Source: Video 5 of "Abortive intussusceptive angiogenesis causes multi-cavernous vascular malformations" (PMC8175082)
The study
The authors inject Cas9 mRNA and guide RNAs against ccm2, a gene linked to human cerebral cavernous malformations, into one-cell zebrafish embryos, giving mosaic loss of the gene. They then examine the blood vessels, especially the caudal venous plexus (a venous network in the tail), and test what influences their shape.

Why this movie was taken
In a living ccm2 CRISPR embryo, endothelial pillars (strands of vessel-lining cells crossing the lumen, also called intussusceptions) in the caudal venous plexus are targeted with short near-infrared laser pulses (0.2-0.4 µJ) during two-photon imaging. The methods place the ablation point at the centre of the imaged field. Single greyscale panel; the signal is presumably an endothelial fluorescent reporter, but the line and exact age are not stated for this movie. Orientation, frame interval and moment of the pulses are not given. 44 frames, no clock; scale bar 50 µm.

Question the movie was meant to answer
What happens to the pillars and to the vessel around them when the pillars are targeted with the laser?

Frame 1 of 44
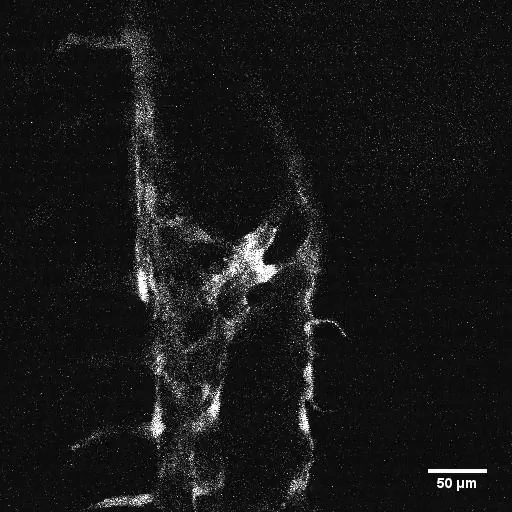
The caudal venous plexus drains blood from the tail and is lined by one thin layer of endothelial cells. It normally begins as a sprouting network, whose channels later fuse and simplify into a main vein. Endothelial pillars crossing the lumen divide the stream, and blood pressure and flow shape the walls around them. In the ccm2 mosaic embryo, endothelial cells lacking the CCM2 adaptor mix with normal ones. In other work, losing this protein releases the MEKK3-KLF2/4 pathway, and the affected vessels tend to dilate. The laser asks whether pillars are merely lodged in a widened vein or mechanically and hemodynamically help to keep it distorted.

For now the plexus looks intact. Endothelial cells form a thick, brightly labelled strand near the targeted centre, with arms reaching toward both neighbouring walls and small gaps between them. Beside it lies a dark space roughly 75 µm wide, probably dilated lumen, since plasma and blood cells are unlabelled, although a single plane cannot exclude tissue between vessels. The outer wall, probably ventral, extends fine filopodia-like processes, while the opposite vessel gives off side branches resembling intersegmental vessels. I see no clear rupture or collapse, so this serves as the baseline, although the pulse timing is unknown.

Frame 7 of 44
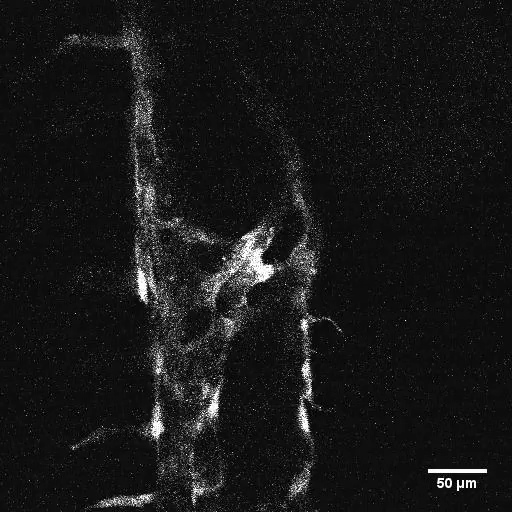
The endothelial pillar is still holding: nothing is severed, and the vein around it keeps its overall shape. The thick central strand keeps its arms, and the gaps beside it remain open, so its cells have not visibly retracted or rounded up. A faint bridge still links it to the outer wall. A tiny bright fleck sits at the strand's edge over these frames. It could be an early mark of laser damage, or simply a fluorescent granule, and with no loss of tissue around it I would not call it ablation.

The outer wall beside the pillar creeps inward from about frame 3, reaching 3–4 µm by frame 7. The strand moves only about 1 µm, and the opposite vessel and the outer wall about 140 µm further along stay put. A slow local pull toward the pillar could do this, as could a small loss of distending pressure acting on the widest stretch; whole-tissue drift would have moved everything. The filopodia-like processes persist, so the outer wall shows no obvious injury. Whether any pulses have been delivered yet remains unknown.

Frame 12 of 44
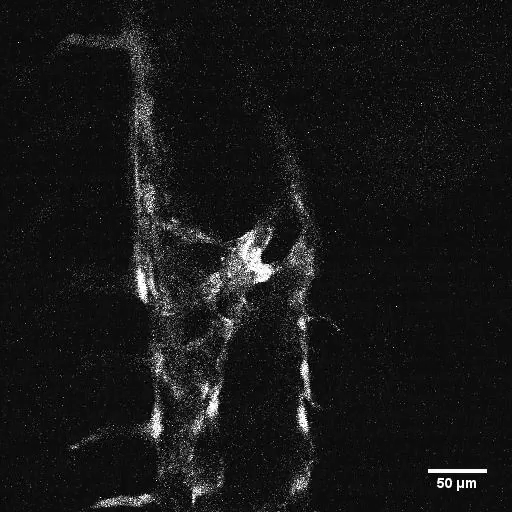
The pillar complex is beginning to reshape around its targeted centre, but it has not been cut. The brightest part of the strand keeps its form, while the arm running from it toward the opposite vessel becomes fainter and more broken up. The small gap under that arm narrows and loses its clear outline. These changes build up over several frames, with no sudden snap or recoil. The endothelial cells may be slowly retracting or thinning, perhaps after sublethal laser damage. A small focal shift could also explain it, since the upper arm now appears to reach closer to the strand.

The outer wall beside the pillar sits roughly another 2 µm inward, about 5 µm in all, while the strand has moved less than 2 µm and the opposite vessel less than 1 µm. The outer wall far from the pillar has moved only about 1 µm. Tissue drift is therefore unlikely, and the wall and strand are drawing together, either because the pillar pulls the wall in or because this widest stretch loses a little distension. The wide lumen stays open, and the wall shows no rupture and keeps its fine processes.

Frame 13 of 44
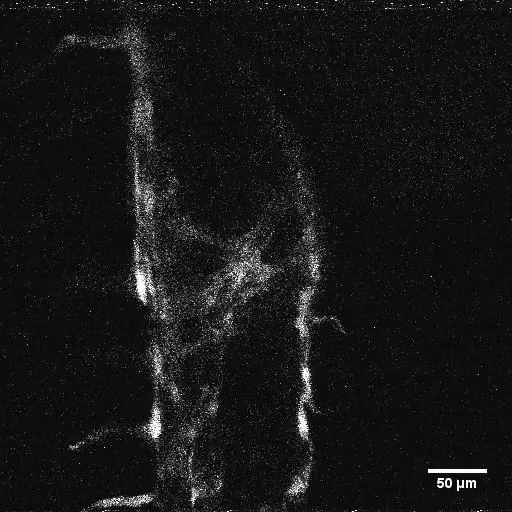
The pillar complex gives way abruptly here, in a single frame step, and the outer wall springs outward beside it. The bright core of the central strand is lost, leaving a dim, diffuse web, and the rounded gap between strand and outer wall loses its sharp edge. At the same moment the wall's inward-pointing attachment flattens and the wall there moves about 6–7 µm away from the opposite vessel, undoing its earlier inward creep. The movement is largest at and just beside the attachment and almost absent about 140 µm further along. This is what release of a local tether would look like, probably because laser pulses bleached or injured the pillar's endothelial cells and loosened their hold on the wall, although no flash or cut is visible.

A change of depth may contribute. The strand's continuation about 120 µm further along the lumen dims too, well away from the target. However, the opposite vessel, the intersegmental-like branches and the outer wall's distant cells keep their brightness, so the whole field has not simply gone out of focus. New noise along the frame edge suggests that acquisition was interrupted, so the true elapsed time is uncertain.

The wide lumen neither collapses nor visibly ruptures. The outer wall keeps its filopodia-like processes, so those cells probably remain viable.

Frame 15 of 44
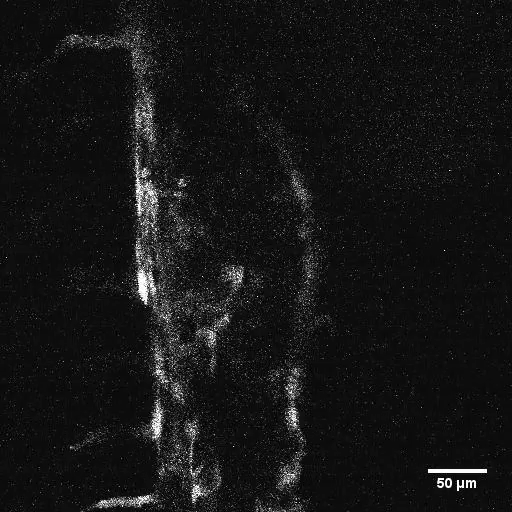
The pillar complex has now come apart, and the vein wall moves in two steps: outward with the loss, then inward. Between frames 13 and 14 the endothelial web spanning the centre disappears, including its bridge to the outer wall. It leaves a compact rounded remnant and a short forked strand, which both persist in frame 15. In frame 14 the opposite vessel and the outer wall with its filopodia-like processes are still sharp, so a whole-field focal shift is less likely than local laser disruption. The strand about 120 µm further along also vanishes, though, so some of the web may have slackened out of the optical plane rather than been destroyed. The rounded remnant is probably a retracting or dying endothelial cell, or a severed stump.

In frame 14 the outer wall beside the lost pillar still holds its outward-sprung position, with a sharp kink just beyond it. In frame 15 the direction reverses. The kink smooths out, and the stretch beyond it moves roughly 6–13 µm toward the opposite vessel, more than the 3–4 µm at the target; the opposite vessel shifts only 1–2 µm. Release of the tether therefore comes first, followed by narrowing along the vein. Falling pressure after a leak or slowed flow could cause that second movement. The kinked stretch also blurs and its processes fade, so some tilt or depth change contributes. The lumen remains open.

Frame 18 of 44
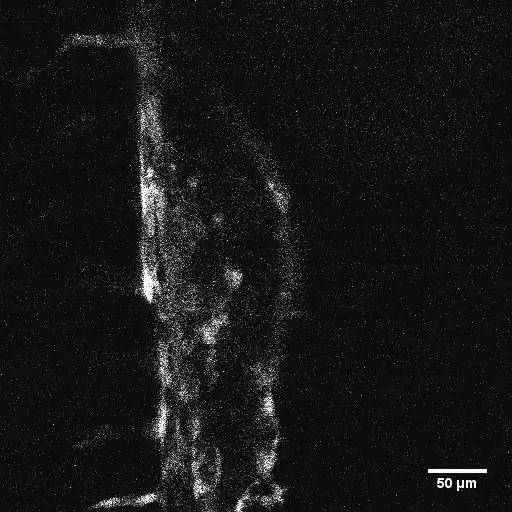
The vein is now narrowing along its length. The outer wall moves steadily inward by about 15–20 µm over three frames, with smaller steps each time, while the opposite vessel shifts about 4 µm toward it. The span between them falls by roughly 15–20%. Because the two sides converge while the rounded remnant and forked strand stay almost still, tissue drift is an unlikely cause, and a depth change can explain only part of it.

The outer wall also shortens. Bright cells on its far stretch slide about 10 µm along the vein toward the target level, and cells on the other side of the target slide about 5 µm the opposite way. A wall that narrows and shortens together looks like a stretched elastic sac losing distending pressure, probably through leakage, reduced flow or easier drainage past the lost pillar. The brief outward spring at frames 13–14 suggests the pillar did hold this wall in locally, but losing that tether cannot itself explain an inward movement that extends well beyond the target. Flow is not visible, so the causes cannot be separated. The outer wall dims in its middle stretch, but no clear breach appears. Haze thickens beside the opposite vessel, perhaps as slackening endothelium folds into the imaging plane.

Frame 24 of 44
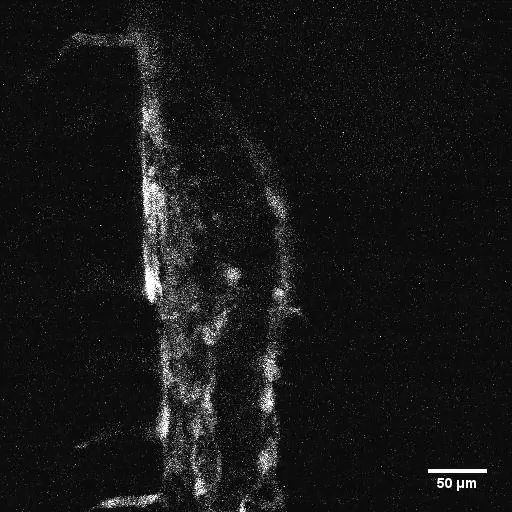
The vein is settling into a narrower shape, and the pillar is not being rebuilt. At the target level, the outer wall moves only about 3–5 µm further inward over these six frames, compared with 15–20 µm over the previous three, and further along the vein it hardly moves inward at all. The opposite vessel moves inward by about 2 µm. This slowdown supports elastic walls approaching a new balance after distending pressure falls, rather than a continuing collapse. The lumen stays open.

The outer wall's middle stretch gradually becomes a sharper, continuous line, and a fine process reappears on its outer side. Its earlier dimming was therefore probably mostly a depth effect, and this stretch of endothelium seems to have survived. A small leak elsewhere remains possible.

The rounded remnant stays compact and nearly still, and no new bridge reaches the outer wall. The strand further along the lumen, lost from view at frames 13–14, brightens from frame 18 and most sharply at frame 21, close to its old place and without an advancing tip. That strand was therefore probably displaced out of the plane rather than destroyed. The web at the target does not return in the same way, which fits local ablation there.

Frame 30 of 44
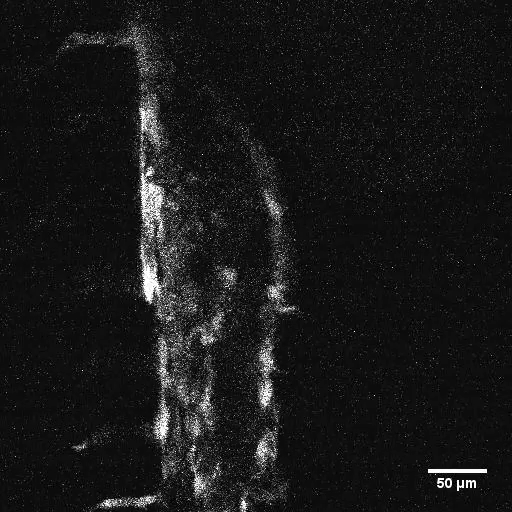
The vein has almost stopped narrowing. Over six frames the span between the walls shrinks by only about 1–3 µm at the target level and by about 3 µm a little further along. The outer wall and rounded remnant shift about 3–4 µm and the opposite vessel nearly 2 µm the same way, so about half of the outer wall's motion is tissue drift or whole-plexus relaxation, and the rest is slow convergence. Cells on the outer wall's far stretch still slide about 6 µm along the vein toward the target, so the wall is settling in length as well as width. The walls are probably nearing a new balance between lowered distending pressure and elastic recoil, and the lumen remains open.

The remnant dims and loses its crisp outline, which could be cell decline, bleaching or slight defocus. The forked strand shows a faint arm toward the opposite vessel, but it emerges in place without an advancing tip, so I would not call it regrowth. A loop further along the lumen also loses one side, which suggests the optical section is still shifting. No bridge re-forms to the outer wall, whose fine process persists, supporting survival of that endothelium.

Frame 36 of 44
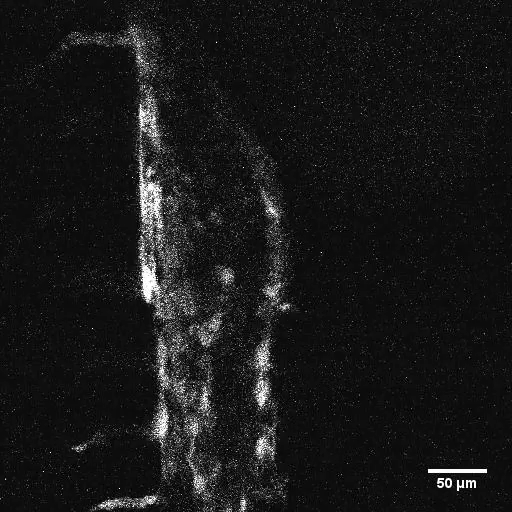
The vein is still creeping narrower, but only slightly, and nothing reconnects across it. Over these six frames the outer wall moves about 3 µm inward both at the target and near the bulge, while the opposite vessel stays within about 1 µm of its place. Convergence has therefore not quite ended, as I suggested at frame 30. Such a slow tail would suit viscoelastic walls and surrounding tissue relaxing under lower distending pressure, although no clock fixes the rate. With flow invisible, leakage and easier drainage remain equally possible.

The remnant regains a rounder, clearer outline, so its earlier dimming was probably defocus rather than cell decline. Its isolated, rounded form fits a detached or dying endothelial cell or a retracted stump, but it does not visibly fragment. The forked strand gathers into a stubbier wedge without extending a tip. The outer wall stays continuous enough to enclose the open lumen, with no visible breach.

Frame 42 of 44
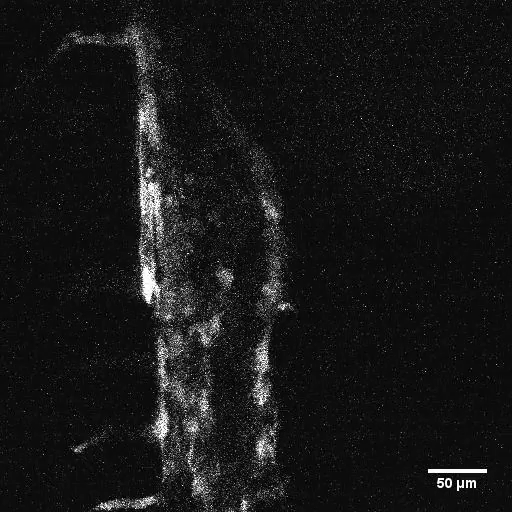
The vein is now close to a steady shape. The opposite vessel and most of the outer wall stay within about 1 µm of where they were, no more than frame-to-frame flicker. Only at the target level does the outer wall creep in by another 1–2 µm, so the slow convergence is fading rather than stopping sharply. The remaining distending pressure, wall elasticity and support from surrounding tissue are probably near balance. The lumen stays open, and the vein shows no sign of widening again, as might be expected if a lost bridge were rebuilt or a leak sealed and pressure recovered.

The rounded remnant and the wedge-shaped strand stay in place without fragmenting, migrating or extending toward the outer wall, whose fine process also persists. Narrowing after pillar loss therefore looks lasting over the recorded period. This fits the idea that the pillar helped keep the ccm2-mosaic vein distended, perhaps by obstructing drainage. Without visible flow or a laser control, though, pressure loss from collateral injury remains possible.

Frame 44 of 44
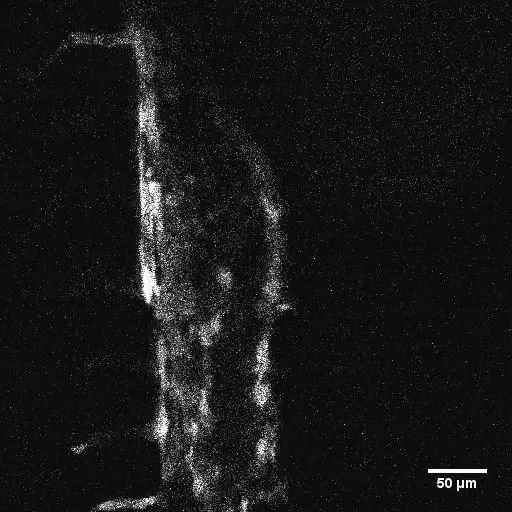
The vein shows no visible change over these last two frames, so the narrowed state persists to the end of the recording. Both walls hold their positions, and small changes in the brightness of the rounded remnant and the wedge-shaped strand are no larger than flicker. Neither sends out a new bridge, and the outer wall remains without an obvious gap.

Across the movie, the pillar complex comes apart around frames 13–14. The outer wall beside it first springs outward by several micrometres; the vein then narrows quickly and settles gradually without closing. The first movement suggests that the pillar was under local tension and held this wall in. The second, larger one shows that losing the tether does not widen the vein, and fits a pillar complex that helped maintain dilation, probably by hindering drainage and raising local pressure. In this ccm2-mosaic vein, the enlarged shape is at least partly reversible within the recording, so it was not fixed by the altered endothelial cells alone.

Leakage, laser-induced slowing of flow or contraction of nearby tissue could produce similar narrowing. One optical section also shows width, not lumen volume. Imaging blood flow and pulsing beside a pillar would help separate these explanations.

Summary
The caudal venous plexus drains the tail through a thin endothelial tube whose width reflects blood pressure, wall elasticity and tissue support. Endothelial pillars crossing the lumen divide the stream. In frames 1–12 the pillar complex spans a dilated ccm2-mosaic vein; one arm fades, and the outer wall beside it creeps about 5 µm inward while the strand and opposite vessel hardly move. At frame 13 the bright core is lost and the wall there springs 6–7 µm outward; by frame 14 the web and its bridge are gone, leaving a rounded remnant and a short strand. From frame 15 the outer wall moves inward, by about 20 µm through frame 18, then ever more slowly. By frames 36–44 the vein is nearly steady, its span at the target down from roughly 140 to 107 µm, still open and without a new bridge. This course probably reflects release of a local tether, then elastic walls settling under lower distending pressure. With no clock, and noise at frame 13 suggesting an interruption, rates are unknown.

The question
Partly answered. The targeted pillar complex comes apart (intact in frame 1, dim in 13, only remnants from 14) and is not rebuilt by frame 44. The vein widens slightly for two frames beside the lost attachment, then narrows by about a quarter at the target, mostly between frames 15 and 24, and stays narrow without closing. The pillar therefore probably pulled on the wall locally, yet its loss is followed by partial reversal of the dilation, which fits a pillar that also hinders drainage. In other work, slowing the heart and stopping flow in this plexus prevented the ccm2 lesion (PMC11849999), so load from flow matters. The movie does not establish the cause: flow is invisible, pulses are unmarked, there is no off-target control, and leakage, laser-slowed flow or depth change could contribute.

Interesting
First, the narrowing is not confined to the target, whereas the outward spring is. Roughly 100 µm along the vein the span falls from about 125 to 84 µm, proportionally more than at the target, and marked stretches of outer wall on either side of the target slide toward each other by nearly 40 µm in all, about a fifth of their separation. A shared pressure drop would let a stretched sac narrow and shorten together. I am fairly sure of the pattern in this plane, less of the cause. Volumetric imaging with labelled red cells and plasma dextran would test it.

Second, the outer wall does most of the moving, while the opposite vessel, bearing the intersegmental-like branches, shifts only about 6 µm inward and later returns about half of that. It may be the dorsal aorta, in which case the span includes more than the vein; branches and neighbouring tissue may also anchor it. The asymmetry is clear, the explanation a guess. Slowing the heart reversibly without ablation would show whether it recurs.

Third, the outer wall's longest fine process is about 30 µm at first, fades at frames 15–18, and a process on this stretch shows only about 10 µm by frame 44. Because the wall slides and blurs in between, it may not be the same one. Retraction could signal reduced sprouting or laser stress, but tilting out of plane is equally likely. Confidence is low. Z-stacks with an endothelial actin reporter, with pulses beside a pillar as control, would decide.

